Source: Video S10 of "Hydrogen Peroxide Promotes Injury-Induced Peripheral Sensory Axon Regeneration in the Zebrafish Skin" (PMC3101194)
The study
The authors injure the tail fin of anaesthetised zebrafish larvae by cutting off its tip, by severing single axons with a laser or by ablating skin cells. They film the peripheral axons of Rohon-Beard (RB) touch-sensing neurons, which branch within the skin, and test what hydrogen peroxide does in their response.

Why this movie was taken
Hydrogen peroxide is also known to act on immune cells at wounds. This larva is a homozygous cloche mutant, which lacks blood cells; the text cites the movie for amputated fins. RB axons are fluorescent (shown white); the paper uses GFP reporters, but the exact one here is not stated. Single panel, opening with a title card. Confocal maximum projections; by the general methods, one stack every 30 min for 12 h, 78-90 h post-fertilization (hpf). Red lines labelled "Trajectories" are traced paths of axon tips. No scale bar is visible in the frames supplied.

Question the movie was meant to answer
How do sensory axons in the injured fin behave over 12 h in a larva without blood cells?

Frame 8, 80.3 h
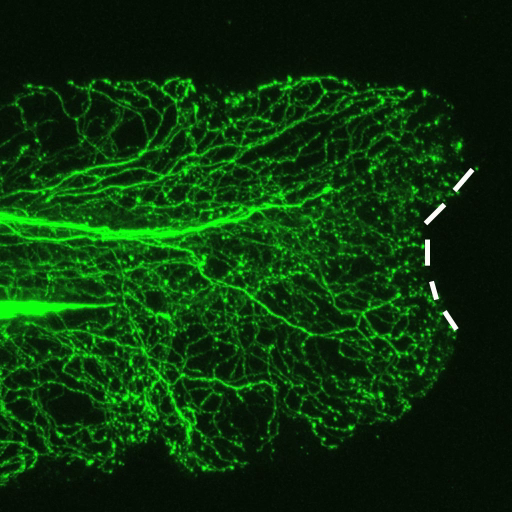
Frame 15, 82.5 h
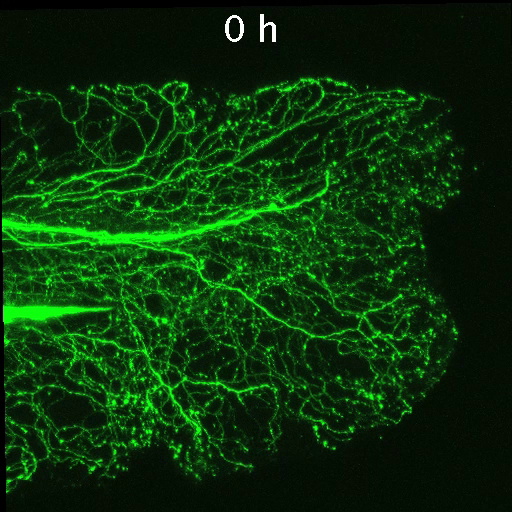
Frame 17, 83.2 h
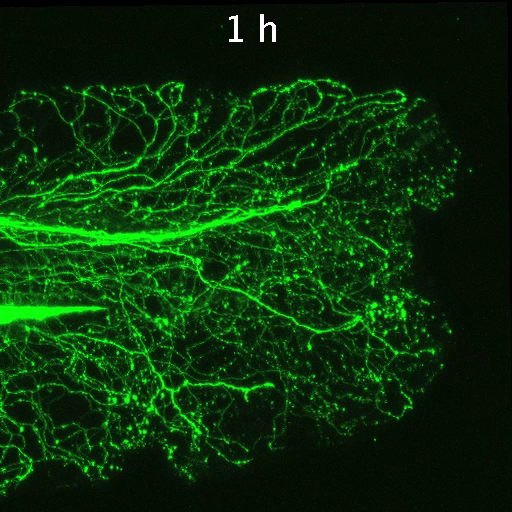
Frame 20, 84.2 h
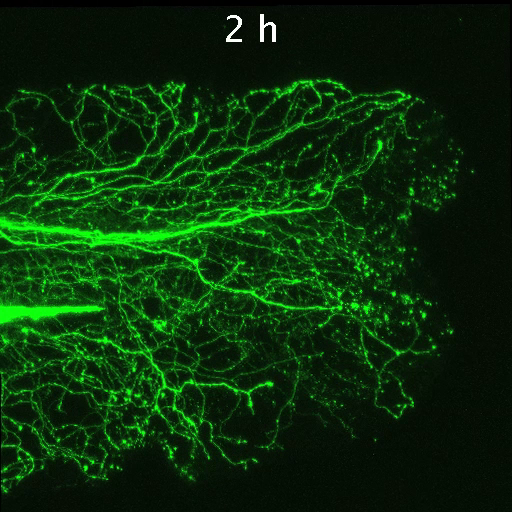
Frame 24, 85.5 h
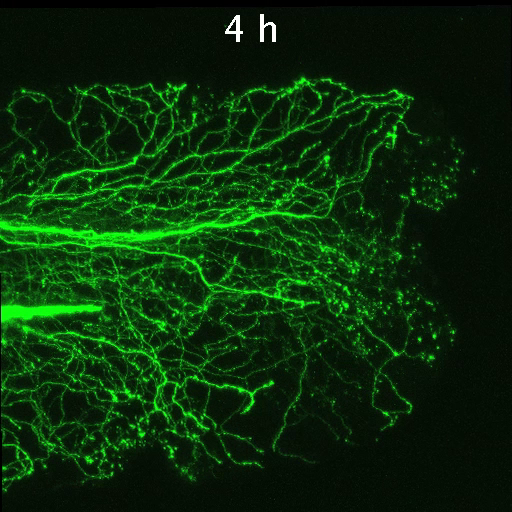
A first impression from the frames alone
The body axis slides headward relative to the fin, so the injured fin appears to stretch along its long axis. The close-ups show the cord tip withdrawing gradually and almost steadily, from about half of the close-up width to about a third. A branch node on the dorsal bundle and the proximal end of a dorsal axon shift headward by a similar amount. The dorsal-caudal corner of the arbor stays nearly fixed, and the bend of the large ventral axon moves slightly tailward. Registration drift alone would move everything together, so body and fin seem to separate. Possible causes are fin-fold growth, relaxation after wound contraction, skin sliding over deeper tissue, or the tail tilting in its mount. The notes say the trunks hold still and do not mention this. If real, some apparent tailward growth and the straightening of the large ventral axon could be passive towing of axons by tissue.

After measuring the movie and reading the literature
Body core slips headward under nearly still skin
In one wounded fish larva without blood cells, the end of the probable spinal cord and a nearby nerve bundle shifted about 25 pixels towards the head while the skin axons beside them moved little, so parts of the tail slipped past each other but the fin as a whole did not stretch.

The first reader saw the probable spinal cord tip and the neighbouring nerve bundle withdraw headward and suggested that the injured fin stretches. Half of that holds, in one larva.

What cannot be tested comes first. The movie has no depth, scale or tissue marker, no uncut cloche sibling was filmed for comparison, and none of the five other movies opened clearly shows a cord end. Cause is therefore inferred throughout.

The withdrawal is seen. The cord tip goes from about x=111 to 80. It is not steady: the thin whisker is lost early, the tip stands still for about 2.5 h, slides about 20 px over 5 to 6 h and stops. Dimming or blurring early frames moves the lowest-threshold tip by at most 2 px; strong degradation moves the high-threshold tip by up to 24 px, but then the thresholds separate, which they do not in the real late frame. A plain 24 px shift reproduces that frame. Five of seven bundle marks move headward 19 to 27 px, one of them weakly tracked; the two marks nearest the fin do not follow.

The stretch is not there. Eight of eight strips of fine skin axons over the body move less than 8 px, and two right beside the cord less than 1 px. Across 538 tracked patches, strain along the fin is zero within about 1%. The skin is not perfectly still: distal patches drift 5 to 7 px headward, patches at the dorsal-caudal edge 8 to 18 px, and one ventral group 26 px tailward. Whether that group is tissue or straightening axons is unknown. Because overall strain is near zero, towing is an unlikely source of the long dorsal trajectories.

None of five other movies repeats it. All five fins shorten along their axis, including the uninjured one, and in three the proximal part moves tailward.

The likeliest cause is mundane: a trunk shortening, bending or settling in agarose, left over after planar alignment. Cord and bundle keep different time courses, so axon tension may account for part of it. The paper warns of tissue movement, describes StackReg and corrects for growth distortion. Figure 6, the only figure with the cloche result, has no cloche images, and the slip is not mentioned. The nearest known biology is 4.4% trunk contraction within 2 h of tail excision (PMC6167316), which is faster and follows notochord injury. Burn-driven axon displacement (PMC11361710) moves the skin instead. What remains is a caution for reading axon positions near the trunk.

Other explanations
1. Wound-induced shortening of the trunk (about 12%). For: 4.4% trunk contraction by 2 h after tail excision (PMC6167316). Against: that is early and follows cutting the notochord; here most cord movement comes about 4-10 h into the movie after a fin notch; no uncut cloche control exists to test it.

2. Two unrelated events: the cord tip withdraws by itself and the bundle is straightened or unzipped by axon tension (about 20%). For: different time courses, loss of the cord whisker, bundle motion fading at x=210 and beyond. Against: similar size and direction; the taper translates.

3. Tilt with depth parallax (about 5%). For: no z data. Against, by inference: a shift of this size between nearby layers needs a large tilt, which should foreshorten the fin, and its axial strain is about zero. Not directly tested.

4. Dimming, focus or bleaching of the cord (about 2%). For: saturation falls from 0.73 to 0.49 and strong degradation moves high thresholds. Against: threshold 110 moves at most 2 px, and bundle marks move too.

5. Fin stretch along its axis, as first proposed (about 1%). Against: strain about zero here and negative in 5 of 5 other movies.

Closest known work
Nearest: PMC6167316 (opened, passages): after tail excision the trunk contracts along its axis, 4.4% by 2 h. Same: axial tissue shortens after tail injury. Differs: notochord cut, early, not cloche, no slip past skin. Left as new: a later slip of the core past skin axons after a fin notch, in one larva, cause unknown.

PMC3101194 (opened, source): tissue movement contaminates tip trajectories and growth distorts arbors. Differs: no cord or bundle slip, no strain.

PMC11361710 (opened, passages): after a burn, keratinocytes carry axons with them; after transection, those away from the edge stay nearly still. Differs: burn, and the skin moves rather than the core.

PMC2726581 (abstract only): mounting and time-lapse imaging with laser axotomy.

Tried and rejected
- A loose-threshold cord width merged with nearby axons and a walk started inside the black alignment border; replaced by a check.
- Dense patch tracking without a corner test slips along straight axons and, in some movies, ran into the trajectory frames; replaced by 1D bundle tracking and corner-filtered patches. Its bundle (-15) and cord (-12) values are kept as contrary measurements.
- Bundle marks at x=60 (correlation 0.33) and x=240 (+7.9) are reported but not relied on.
- Literature searches on axis sliding, cloche oedema and mounting found no direct match.

